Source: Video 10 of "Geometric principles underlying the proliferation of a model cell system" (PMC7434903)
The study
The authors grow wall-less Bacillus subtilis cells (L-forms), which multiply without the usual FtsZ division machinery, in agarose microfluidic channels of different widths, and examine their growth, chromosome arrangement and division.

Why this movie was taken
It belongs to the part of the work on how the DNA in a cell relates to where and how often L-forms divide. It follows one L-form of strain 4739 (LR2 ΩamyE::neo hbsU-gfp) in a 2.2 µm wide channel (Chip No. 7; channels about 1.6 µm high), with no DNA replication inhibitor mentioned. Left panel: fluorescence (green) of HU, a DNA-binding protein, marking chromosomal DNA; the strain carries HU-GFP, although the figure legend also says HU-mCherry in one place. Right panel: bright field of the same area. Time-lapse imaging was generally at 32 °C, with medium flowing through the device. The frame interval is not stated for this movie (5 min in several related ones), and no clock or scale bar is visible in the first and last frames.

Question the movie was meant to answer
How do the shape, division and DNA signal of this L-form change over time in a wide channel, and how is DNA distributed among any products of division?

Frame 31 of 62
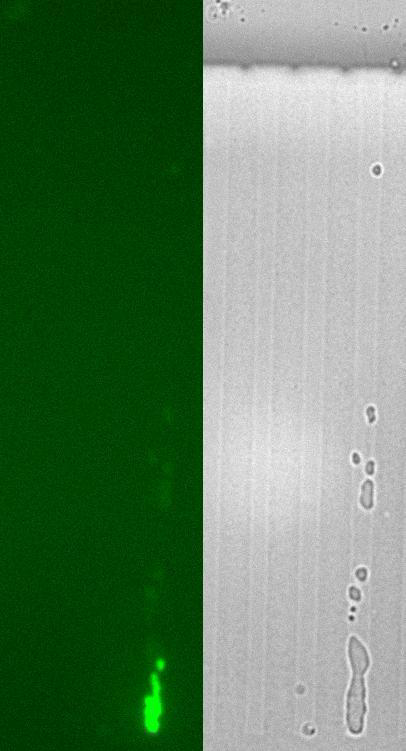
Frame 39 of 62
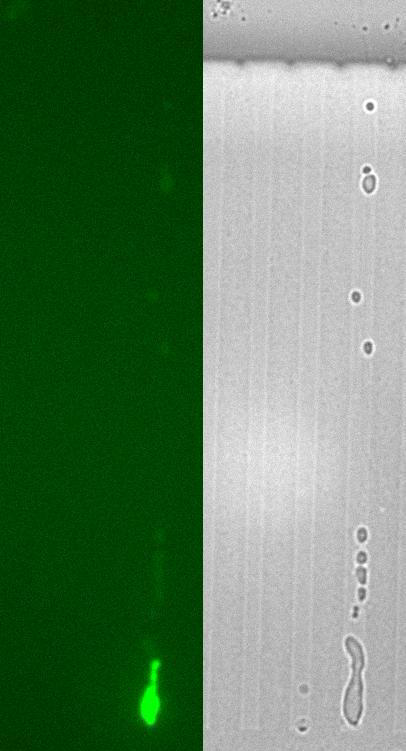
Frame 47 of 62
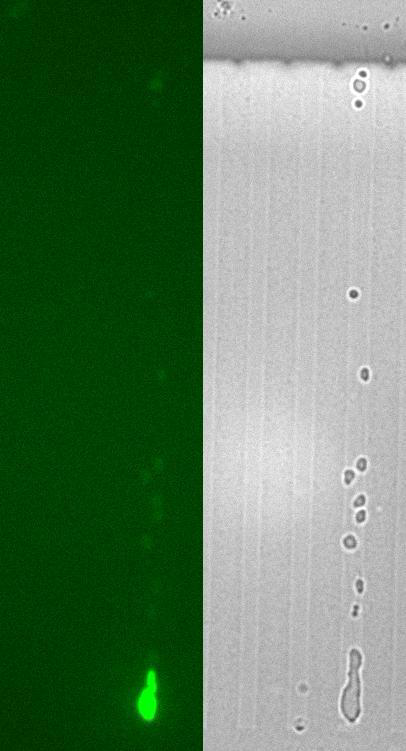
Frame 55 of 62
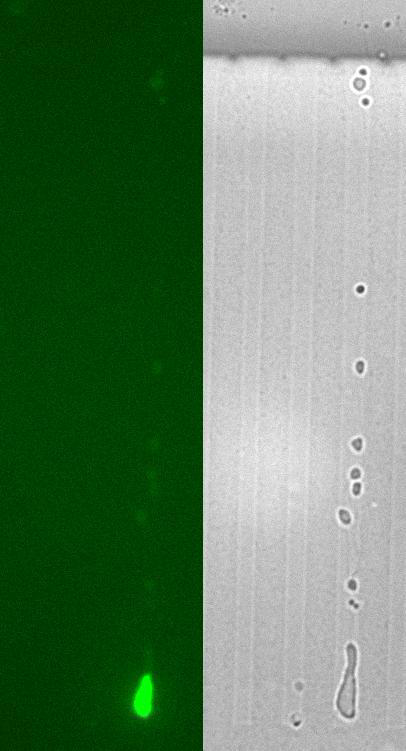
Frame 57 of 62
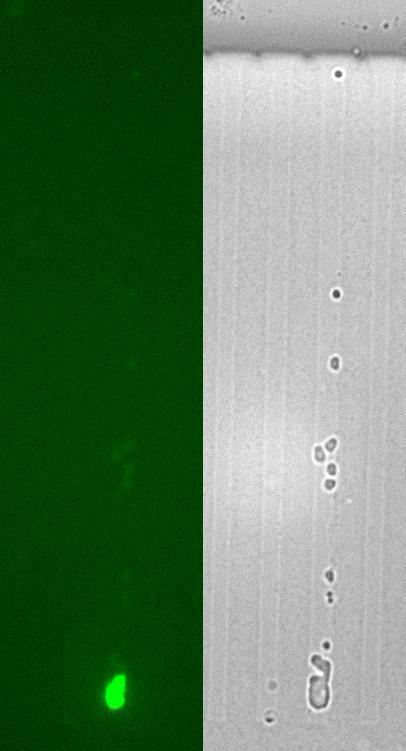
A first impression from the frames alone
A neck threaded by DNA reopens, whereas the outer part separates after DNA has withdrawn. Seen: near frame 32 the waist is narrow with an HU-marked strand running through it, and it then widens again. From about frames 47 to 58 the DNA retracts into the base, the emptied tube folds, the bridge disappears and a large DNA-poor product separates. Inference: DNA in a neck may physically veto scission, acting as a crude nucleoid occlusion without FtsZ or Noc targeting. Alternatively, both DNA position and pinch site may follow local tube width. This movie gives one case of each outcome.

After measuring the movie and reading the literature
DNA-filled neck stays open; emptied tube later splits
In one wall-less bacterium a narrow neck with DNA running through it did not split, and the outer part came off only after the DNA had slid back; but in the paper's other movies some DNA-filled necks do split, so DNA can at most discourage division, which the paper already says.

The causal test cannot be made here: nothing changes the DNA in a neck while holding its width. The one equal-width comparison the movie allows came out inconclusive. Narrow DNA-holding rows were present in 24 frames with 0 closures, narrow DNA-free rows in 16 frames with 1 closure (p = 0.40, a check, and the frames are not independent).

What is seen, in one wall-less B. subtilis cell, is this. A waist narrows from 16 px at frame 26 to 7 px at frames 32-33 with a bright HU strand through it. It widens to 13 px at frame 37, in a single step that coincides with shortening of the tip and a 6-px field shift, and then narrows to 5 px at frame 41. 'Reopens' is therefore only partly right. From about frame 45 the HU front recedes into the base. The emptied tube, 7-8 px wide, stays whole for 30-40 minutes. It is folded at frame 57 and the outer piece is free by 59. The field moved about 19 px at that moment, so the timing of the break is not evidence about DNA.

DNA-free tips were shed at frames 25, 32 and 42. Two of these three happened while a narrow DNA-holding waist persisted, but their own necks were not captured, so they show where division occurs, not that DNA decides it.

Other movies argue against an absolute veto. Of 6 closures scored in untreated cells, 2 lay at an HU gap, 2 had HU continuous through the waist in the frame before (Movie 3 lower waist; Movie 7 frames 26-27), and 2 in Movie 8 are ambiguous, one of which the authors call a bisection. Movies 7 and 8 were chosen to show bisection, so this is no rate. In replication-inhibited Movie 12, 5 of 5 closures seen lay in DNA-poor parts. The authors' unselected count is 41 of 45 between nucleoids.

The source paper, PMC7434903, already proposes FtsZ-independent nucleoid occlusion with a possible biophysical basis, and its Movie 7 legend says chromosomes in invaginations probably prevented division. Fig. 5c uses this cell and shows the threaded neck at 175 min. Figs 3 and 4 and Supplementary Figs 3 and 4 were also viewed.

Judgement: a real sequence, one cell, an illustration of a known bias. A soft bias is my best reading (about 0.5); geometry or position alone remains a serious rival (about 0.3). Only the late order of events in this neck is not narrated in print.

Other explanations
A. Geometry or position alone: DNA and pinch site both follow local width, or the DNA-free part is simply the outer end. About 0.3. For: the waist narrows 16 to 5 px with DNA present; equal-width rows do not differ; the DNA-free part is always the outer end, so position and DNA are confounded. Against: 5 of 5 Movie 12 closures avoid DNA in a straight channel of even width.
B. Mechanical trigger: flow or handling folded and cut the tube at 56-57 (19 px shift) and shortened the tip at 36-37 (6 px). About 0.12 as the whole explanation; likely enough as a contributor to timing that I do not use the timing as evidence. Against: sheds at 31-32 and 41-42 came with shifts of about 1 px.
C. HU display artefact (saturation, glow, focus). About 0.03. Against: the HU front recedes over more than 10 frames inside a sharp outline. Display thresholding does limit the scoring of DNA in Movies 3, 7 and 8.

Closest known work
Nearest: PMC7434903 (opened), same cell and same idea that DNA in a constriction hinders FtsZ-free division. Left as new: only the late sequence of one neck (one-frame widening, DNA withdrawal, 30-40 min lag, break). PMC5390494 (opened at matching passages): chromosome segregation as a possible driver of protrusion; no neck veto in those passages. PMC3603455 (opened at matching passages): the nucleoid might promote fission, the opposite sign. PMC4244569 (opened; searched words gave no match): excess-membrane proliferation. Abstract openings only, not opened: PMC5123018, PMC7858058 and PMC4331003 (Noc in walled cells).

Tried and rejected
Corrected since the first version: 'Movies 3, 7, 8 and 12 fit' was too generous, as I had left out the Movie 3 lower waist, which closed with HU continuous. The tip sheds were overstated as an equal-width comparison; only 2 of 3 occurred with a narrow threaded waist and their own necks were not captured. The equal-width test was run and was inconclusive. First segmentation failed on open outlines; the second leaked in some frames; the fixed-threshold pass closed all frames 26-56. Registration scores after frame 57 are modest (0.41-0.58). Saturation or focus as the cause of HU withdrawal was rejected. Integrated HU was not used as DNA content. Causal tests (condensing DNA, closure rate at equal width across many necks) cannot be run on these files.

